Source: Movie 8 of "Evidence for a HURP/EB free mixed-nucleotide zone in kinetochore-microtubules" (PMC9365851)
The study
The authors examine the nucleotide state of tubulin (GTP or GDP) along the microtubules of the mitotic spindle in human cells, using fluorescent microtubule-binding proteins, purified proteins and a computational model.

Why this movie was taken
To compare spindles carrying normal α-tubulin with spindles carrying E254A α-tubulin, a mutant that cannot hydrolyse GTP. Cells are living hTERT-RPE1 (human retinal pigment epithelial) cells expressing EB3-GFP, arrested in metaphase with MG132. Top row, magenta: RFP-tagged α-tubulin. Bottom row, green: EB3-GFP, an end-binding protein widely used as a marker of GTP-tubulin at growing microtubule ends. Four columns, one cell each: the left has wild-type RFP-α-tubulin; the other three have RFP-E254A-α-tubulin, arranged from low to high expression (white wedge). Each frame is a projection of 3 planes 0.5 µm apart, every 2 s for 2 min. A scale bar is in each panel; its label is too small to read with confidence.

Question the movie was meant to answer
How do the amount, distribution and movement of EB3-GFP compare between wild-type and E254A cells, and across E254A expression levels?

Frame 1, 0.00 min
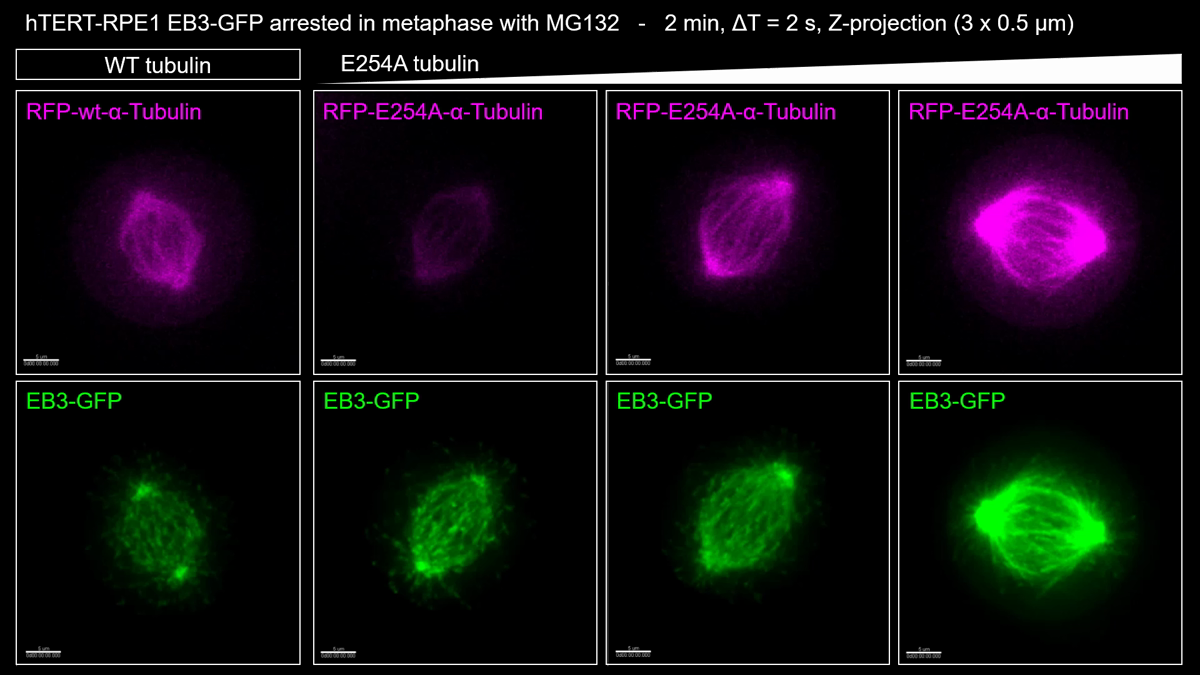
These are bipolar metaphase spindles, held there because MG132 blocks the proteasome and so the cyclin B and securin destruction that starts anaphase. Spindle microtubules grow by adding GTP-tubulin at plus ends. Glutamate 254 of each incoming α-tubulin normally triggers hydrolysis of the GTP on the β-tubulin beneath it, so the GTP-like cap EB3 recognises stays short and the older lattice becomes GDP-tubulin. E254A subunits, mixed with endogenous tubulin, should leave GTP behind in the lattice; the experiment asks whether EB3 then spreads from tips along microtubules.

In the wild-type cell, EB3-GFP forms short comets within the spindle and around it in the asters, and concentrates at the poles, where many microtubules are nucleated. The low-expression E254A cell keeps this comet pattern, with somewhat stronger spindle EB3, although its RFP-tubulin is dimmer than wild type. At intermediate expression EB3 appears more streaky between the poles, though comets remain. In the highest expresser EB3 decorates long, continuous fibres and intense poles, closely matching the tubulin, as expected for a GTP-like lattice. Denser bundling, higher EB3-GFP expression or display saturation could contribute to that brightness, and one frame cannot show whether these EB3 patches move.

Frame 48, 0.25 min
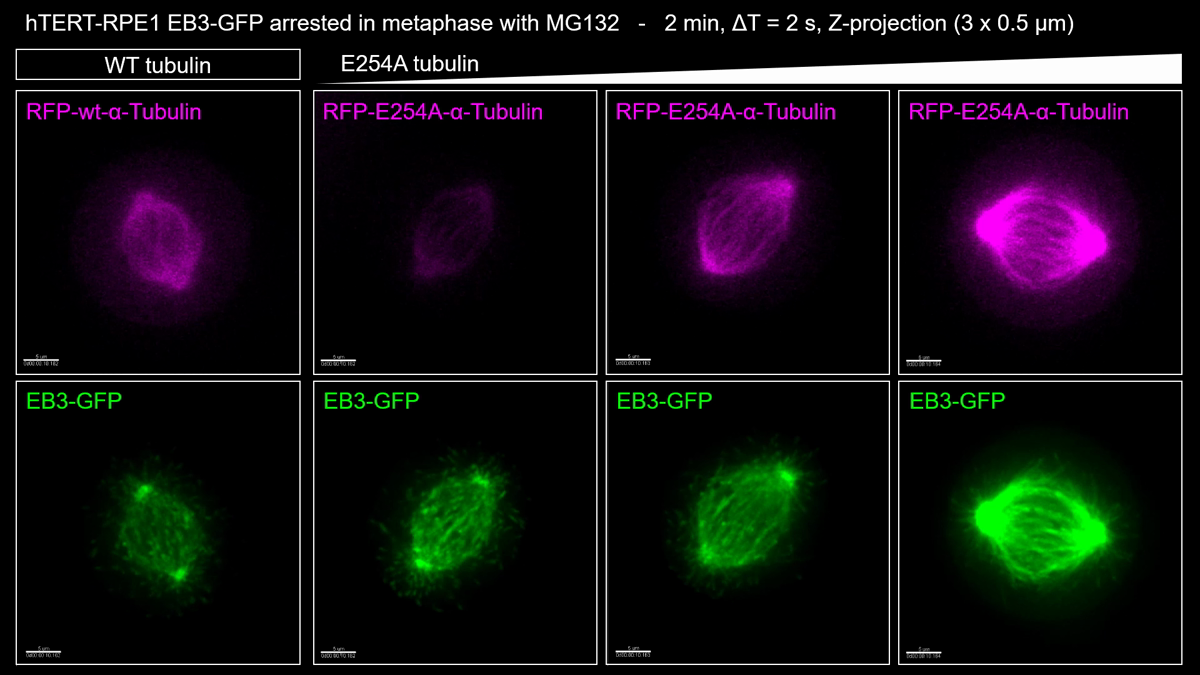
Microtubule growth keeps renewing the EB3-binding tips while the spindles hold their length and shape, as expected for a metaphase steady state. Over these first 10 s of the panel clock, astral EB3 comets run outward from both poles at about 0.2 µm/s in the wild-type and low-expression E254A cells, within the 0.1-0.32 µm/s range analysed for EB1 comets in mitotic kidney cells (PMC13322201). A typical tip therefore advances about 2 µm, enough to replace most of the wild-type EB3 pattern while the tubulin outline and poles stay put. The intermediate cell also sends comets outward, but over a more persistent EB3 background.

In the highest expresser, the same long fibres keep their EB3 coat: the spindle EB3 pattern is almost as well preserved as the tubulin pattern. Faint EB3 spots still move outward among short astral rays, so some ends probably grow. On purified E254A microtubules EB3 coats the whole lattice and each molecule stays for roughly 80 s (PMC7018511), whereas EB exchange at normal tips is subsecond (PMC6398475). The coat could thus reflect long-lived binding sites, slow EB3 release, or both. Saturation could still hide comets on these fibres.

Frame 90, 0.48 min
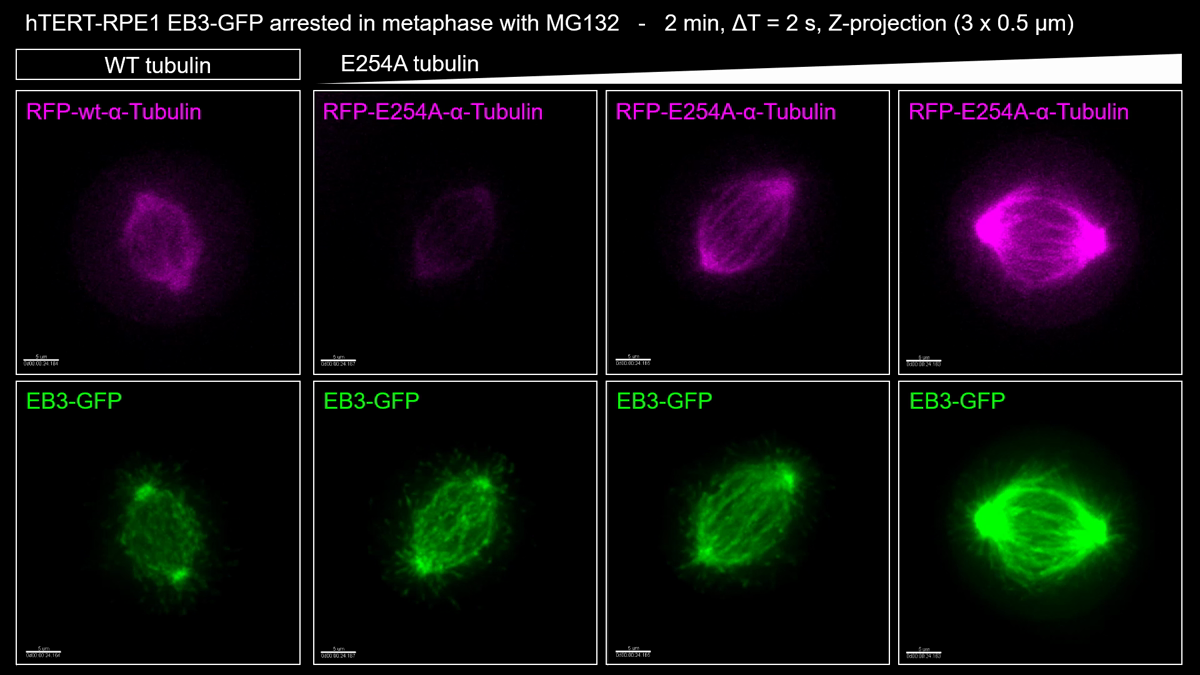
Over this interval, about 14 s on the panel clock (now near 24 s), all four spindles stay in steady state: poles and main fibre bundles nearly hold their places while growing ends turn over. In wild type, EB3 comets keep leaving two persistent polar foci at about 0.25 µm/s, and little of the spindle EB3 pattern survives the interval, fitting caps that mature to GDP-tubulin soon after growth passes.

The intermediate E254A cell looks like a mixture. Comets leave its poles at about 0.2 µm/s, yet between the poles EB3 lies along streaks that follow tubulin fibres and mostly stay where they were, about twice as persistent as the wild-type pattern. Mutant subunits scattered among endogenous tubulin would probably leave such patchy GTP-like lattice behind still-growing tips, although new comets following the same bundles would also look persistent.

In the highest expresser, the EB3-coated arcs largely persist while fainter astral comets still move outward, so some astral microtubules remain dynamic. Its displayed tubulin signal falls by about a tenth while EB3 hardly changes, more likely RFP bleaching than loss of polymer.

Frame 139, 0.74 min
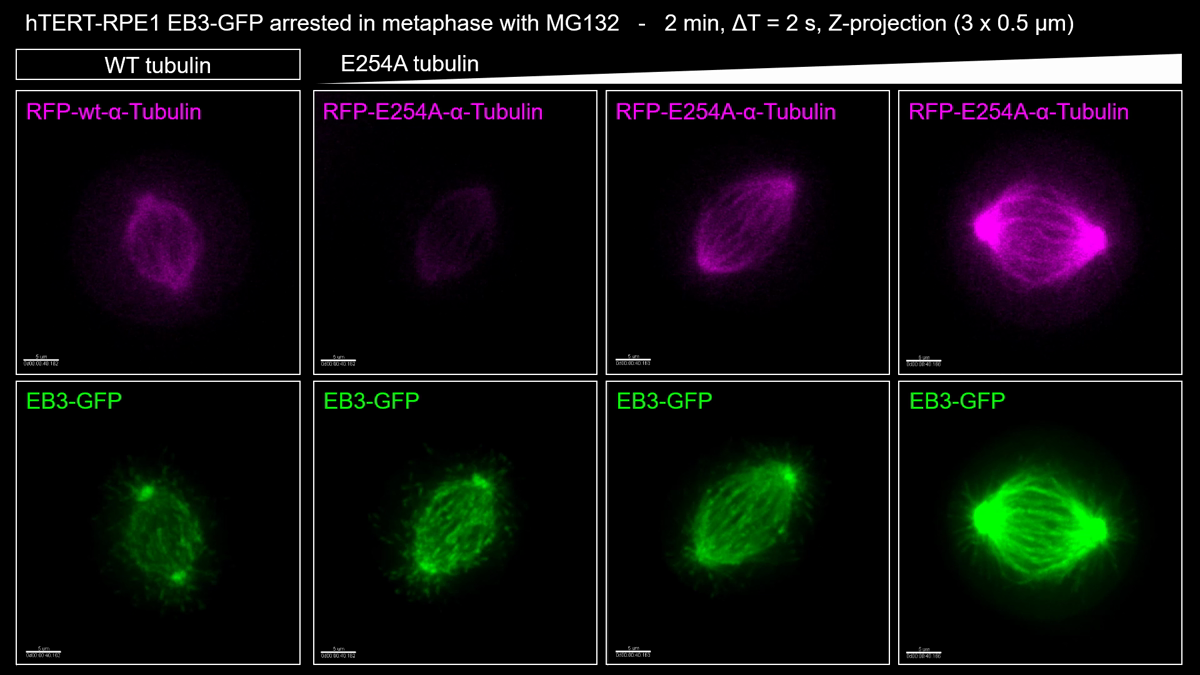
In the highest E254A expresser, the spindle stays bipolar and about the same length, but the fibres between its poles begin to rearrange over these 16 s or so (panel clock about 40 s). A few heavy arcs give way to thinner, more evenly spaced ones, and EB3 changes to the same degree as tubulin. That fits EB3 labelling the lattice of each fibre, wherever the fibre goes, rather than only a cap moving along it. Bundles probably shift sideways or move in and out of the three thin planes.

Slender EB3 rays also stand out beside both of its poles, several continuous back to the pole. Mutant subunits probably leave GTP-like lattice along astral microtubules too, so bundling inside the spindle is unlikely to be the only cause of the coat. Faint EB3 spots move outward along this aster at about 0.16 µm/s, so EB3-coated microtubules appear still able to grow.

In the intermediate cell, astral comets keep leaving the poles while streaks between the poles partly persist, supporting the mixed state. Wild-type and low-expression comets continue outward without visible spindle elongation or shortening.

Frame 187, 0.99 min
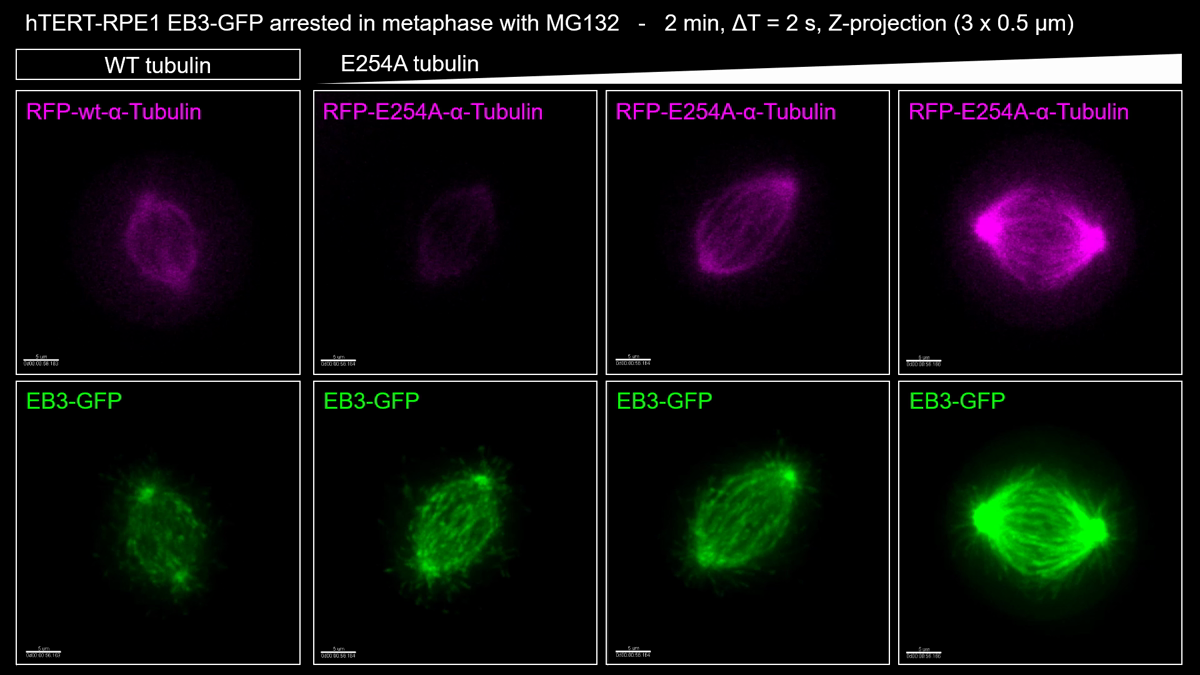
The highest expresser's central fibres undergo a large rearrangement over these 16 s (to about 56 s on the panel clock): neighbouring strands near the spindle middle drift sideways and converge, and little more than a third of the fibre pattern is preserved. EB3 and tubulin patterns change together, so the continuous EB3 coat travels with the polymer. Pole-to-pole length stays essentially unchanged in all four cells, so growth and loss of polymer still balance. Tubulin fades by less than a tenth in this cell, probably from bleaching.

In wild type, the polar EB3 foci look less compact than 16 s earlier, especially at one pole. Tubulin at that pole has also been dimming relative to the rest of the spindle, so the pole is probably drifting out of the thin imaged volume, rather than nucleating fewer microtubules.

In the intermediate E254A cell, EB3 between the poles looks somewhat more dashed, yet its pattern follows tubulin as closely as before and persists more than in the low-expression cell, whose spindle EB3 is about equally bright. A patchy lattice signal beneath moving comets remains the better reading, though comets sharing bundles cannot be excluded.

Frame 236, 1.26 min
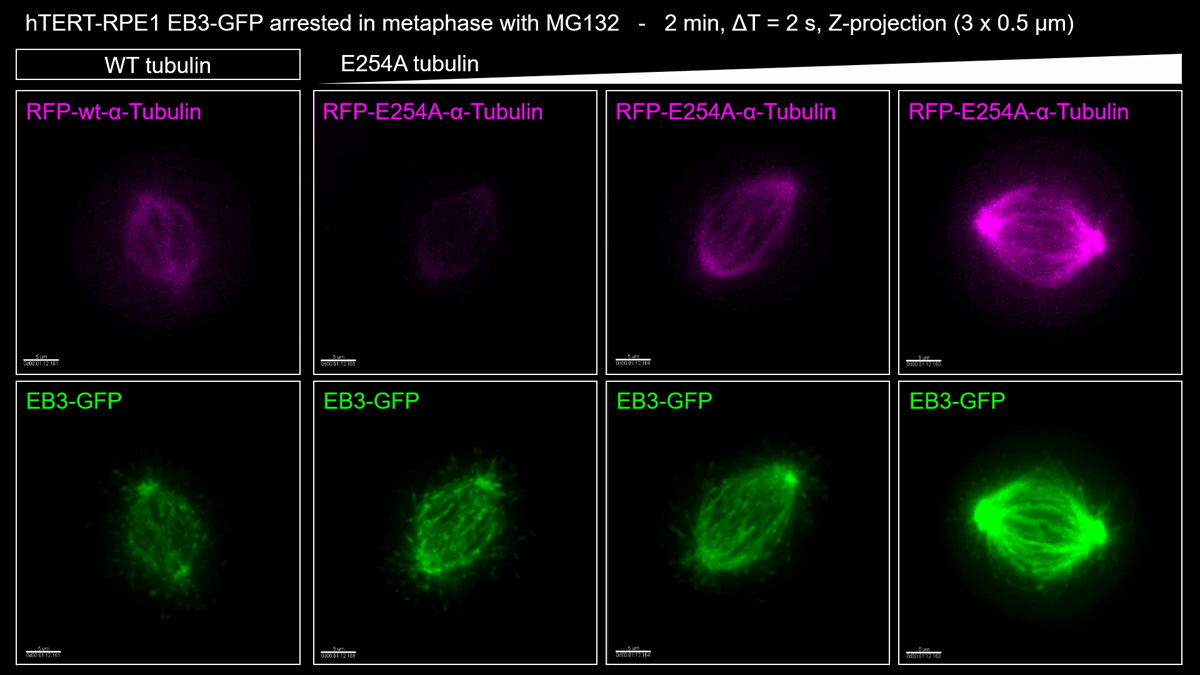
Fibres of the highest expresser keep regrouping during the next 16 s or so (panel clock about 1 min 12 s), as extensively as in the previous interval, while EB3 stays on them. EB3 and tubulin patterns again change together, as expected if EB3 sites lie along the lattice. Sideways movement of bundles and fibres passing through the thin imaged volume could both contribute. Outside its saturated poles, faint EB3 comets still move outward, so the mutant has not simply frozen the whole array.

In the intermediate E254A cell, short astral EB3 streaks continue to leave both poles at about 0.2 µm/s, without a clear increase in their number, and the spindle EB3 pattern persists about as well as before. GTP-like tips and their turnover therefore survive at this mutant dose alongside the more persistent streaks. Wild-type and low-expression comets also keep running outward at 0.2-0.25 µm/s without developing such a coat. No cell shows net elongation or shortening.

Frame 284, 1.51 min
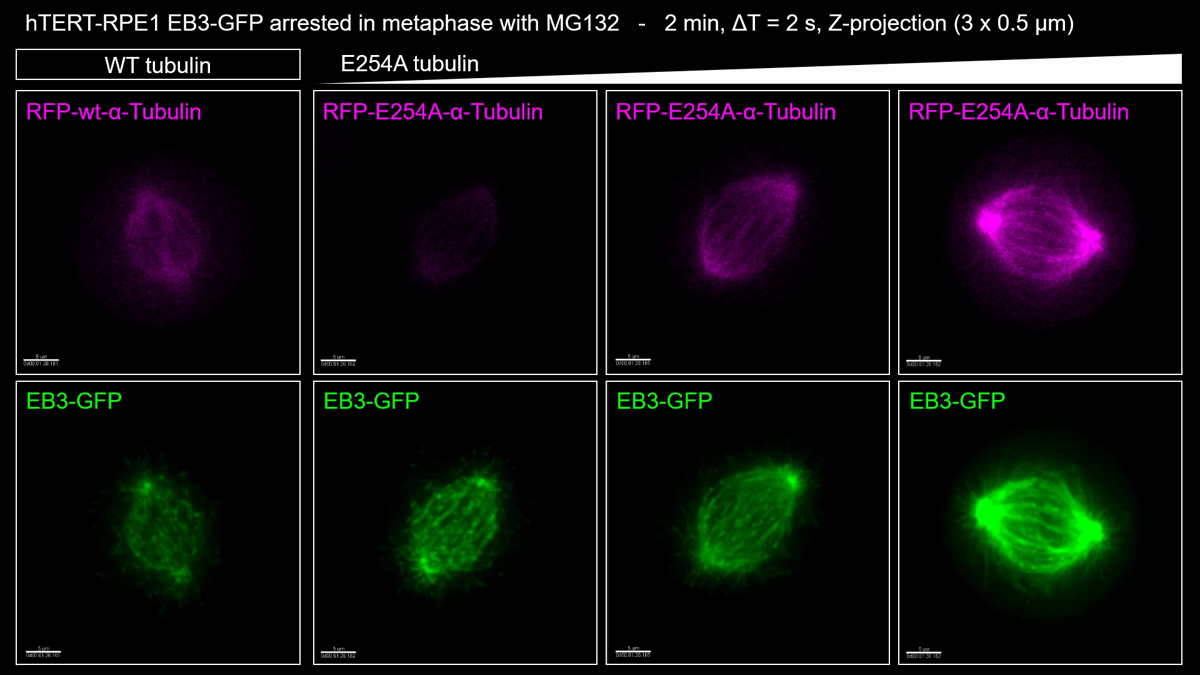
In the highest E254A expresser, EB3 marks astral microtubules along much of their length as well as the fibres between the poles. Over these 16 s or so (panel clock about 1 min 28 s), slender EB3 rays remain beside both poles, several continuous back towards the pole, with no clear gain in number. Faint EB3 spots keep moving outward at about 0.15 µm/s through this aster, so growing ends and labelled shafts coexist there. Between the poles, the fibre rearrangement slows, and EB3 and tubulin keep changing together.

In wild-type and low-expression cells, separate comets keep running outward, and the intermediate cell retains its mix of moving tips and more persistent streaks. One wild-type polar EB3 focus keeps weakening relative to the spindle while the other holds, consistent with that pole leaving the imaged volume. All four spindles keep nearly the same length, so widespread EB3 binding has not visibly upset the balance of polymer gain and loss over this short time.

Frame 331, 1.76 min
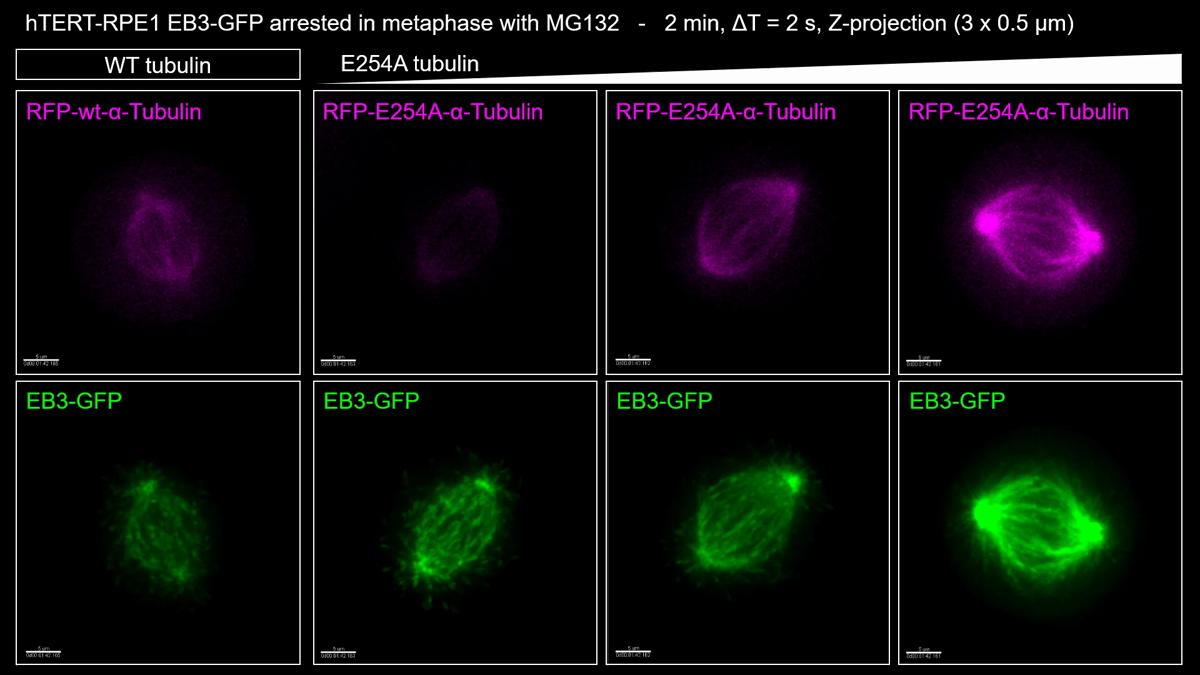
In the highest E254A expresser, the fibre array settles: over about 14 s (panel clock near 1 min 42 s), about three quarters of both the EB3 and tubulin patterns are preserved. Some neighbouring strands near the spindle middle become less distinct, leaving fewer arcs with darker gaps, and a thick bundle running into one pole, already present, stands out more clearly. EB3 shows the same arcs and gaps, so it keeps following the polymer whether the fibres move or rest. The small regrouping that remains could be lateral bundling or fibres drifting through the thin imaged volume.

The low-expression cell still sends out EB3 comets at about 0.2 µm/s, with many short dashes outside one pole, and these look brighter and often longer than wild-type speckles despite very dim RFP-tubulin. A few mutant subunits might slow cap loss slightly, but more EB3-GFP in this cell would explain the brightness equally well. Wild-type and intermediate patterns are otherwise unchanged, and all four spindles keep their length.

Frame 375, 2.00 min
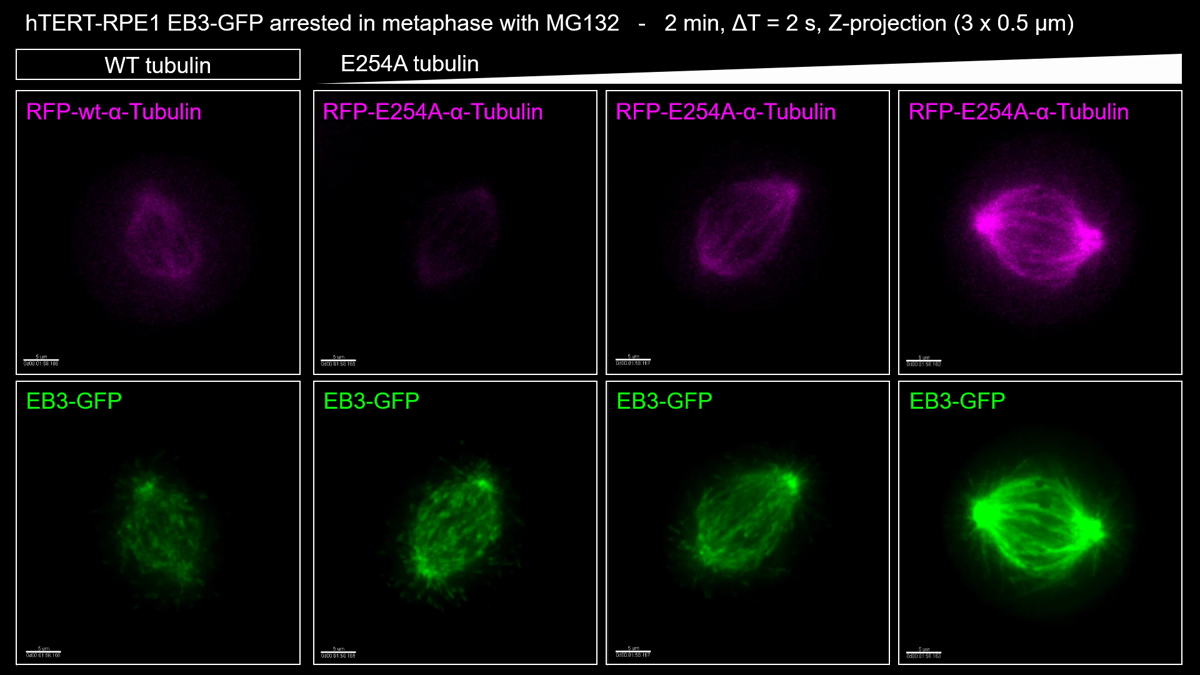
All four spindles complete the recording (panel clock just under 2 min) still bipolar and close to their starting length, so E254A has changed where EB3 binds without visibly upsetting the polymer balance over two minutes. Kinetochore attachment and chromosome segregation were not tested here.

In the highest expresser, the fibres mostly hold their places, with EB3 still running along the same bundles as tubulin and only slight separation of neighbouring arcs. Fine EB3 rays stand out around both poles as the polar tubulin signal dims slightly, probably through bleaching, and faint comets still move outward.

In the intermediate cell, EB3 resolves into short dashes, and its spindle pattern changes more and matches tubulin less than in the preceding interval, so moving tips are now a larger share of what is seen. Wild-type and low-expression comets also keep running outward. A continuous, lattice-wide EB3 coat therefore appears clearly only at high mutant dose. However, the highest expresser also has the strongest EB3 haze filling its cytoplasm, which probably means more EB3-GFP if the panels share one display setting. With one cell per level, the dose relationship remains suggestive.

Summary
MG132 holds all four cells in metaphase, where bipolar spindles keep their shape by balancing tubulin gain and loss. EB3 binds GTP-like tubulin; E254A subunits should preserve that state in older lattice.

From 0.00 to 2.00 min, pole-to-pole length barely changes in any cell. In the wild-type and low-expression E254A cells, EB3 comets run outward from the poles throughout. The intermediate cell combines such comets with streaks that stay on tubulin fibres, until more of its EB3 appears as changing dashes by 2.00 min. In the highest expresser, EB3 coats continuous fibres and broad poles from the start, and slender astral rays reaching back to the poles, clearest at 0.74 min. Its fibres rearrange most between about 0.74 and 1.26 min and settle by 1.76 min; EB3 and tubulin patterns change together. Faint comets still move outward around its poles. RFP-tubulin fades by about half in the three cells where it can be measured well, probably by bleaching, without spindle shrinkage.

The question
The movie answers partly. Distribution is clearest: EB3 is punctate in wild type and continuous along microtubules in the highest expresser. Apparent spindle EB3 at 0.00 min is about 1.6 times wild type in both the low and intermediate cells, although their RFP differs about threefold, and at least 2.7 times in the highest, where it is clipped. Movement also differs: astral comets advance at about 0.25 µm/s in wild type, slightly over 0.2 in low and intermediate cells, and about 0.15 in the highest, where the coat may bias the estimate down. Over 10-16 s, spindle EB3 patterns are about half as persistent as tubulin in wild type, three quarters in the intermediate cell and nearly equal in the highest. The highest expresser also has the most cytoplasmic EB3 haze, so greater EB3-GFP expression could contribute to its coat; one cell per condition and unknown display scaling prevent firm dose conclusions.

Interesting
First, all three E254A spindles look longer than wild type (about 12.5-13 µm between poles): low about 14, intermediate nearly 16, highest about 15. The study's companion movie of other cells (Movie 9) shows the same direction. Mutant lattice might stabilise microtubules, but tilt or cell size could explain it. Confidence is low to moderate; measure three-dimensional length in many cells against RFP expression and cell volume.

Second, growing ends persist in the highest expresser despite its coat. On pure E254A microtubules EB3 stays bound for roughly 80 s and catastrophes vanish (PMC7018511), so mixed lattice with endogenous tubulin may keep this array dynamic. Confidence is high for outward comets, low for slower growth; track ends with an EB-independent tip marker, and photobleach EB3 on the fibres to measure its release.

Third, one wild-type polar EB3 focus fades by 2.00 min while the other dims only as much as the spindle. Tubulin at the fading pole also weakens relative to the spindle, so pole drift out of the thin volume is more likely than a fall in nucleation. Confidence is moderate; image full spindles with centrosome and γ-tubulin markers.

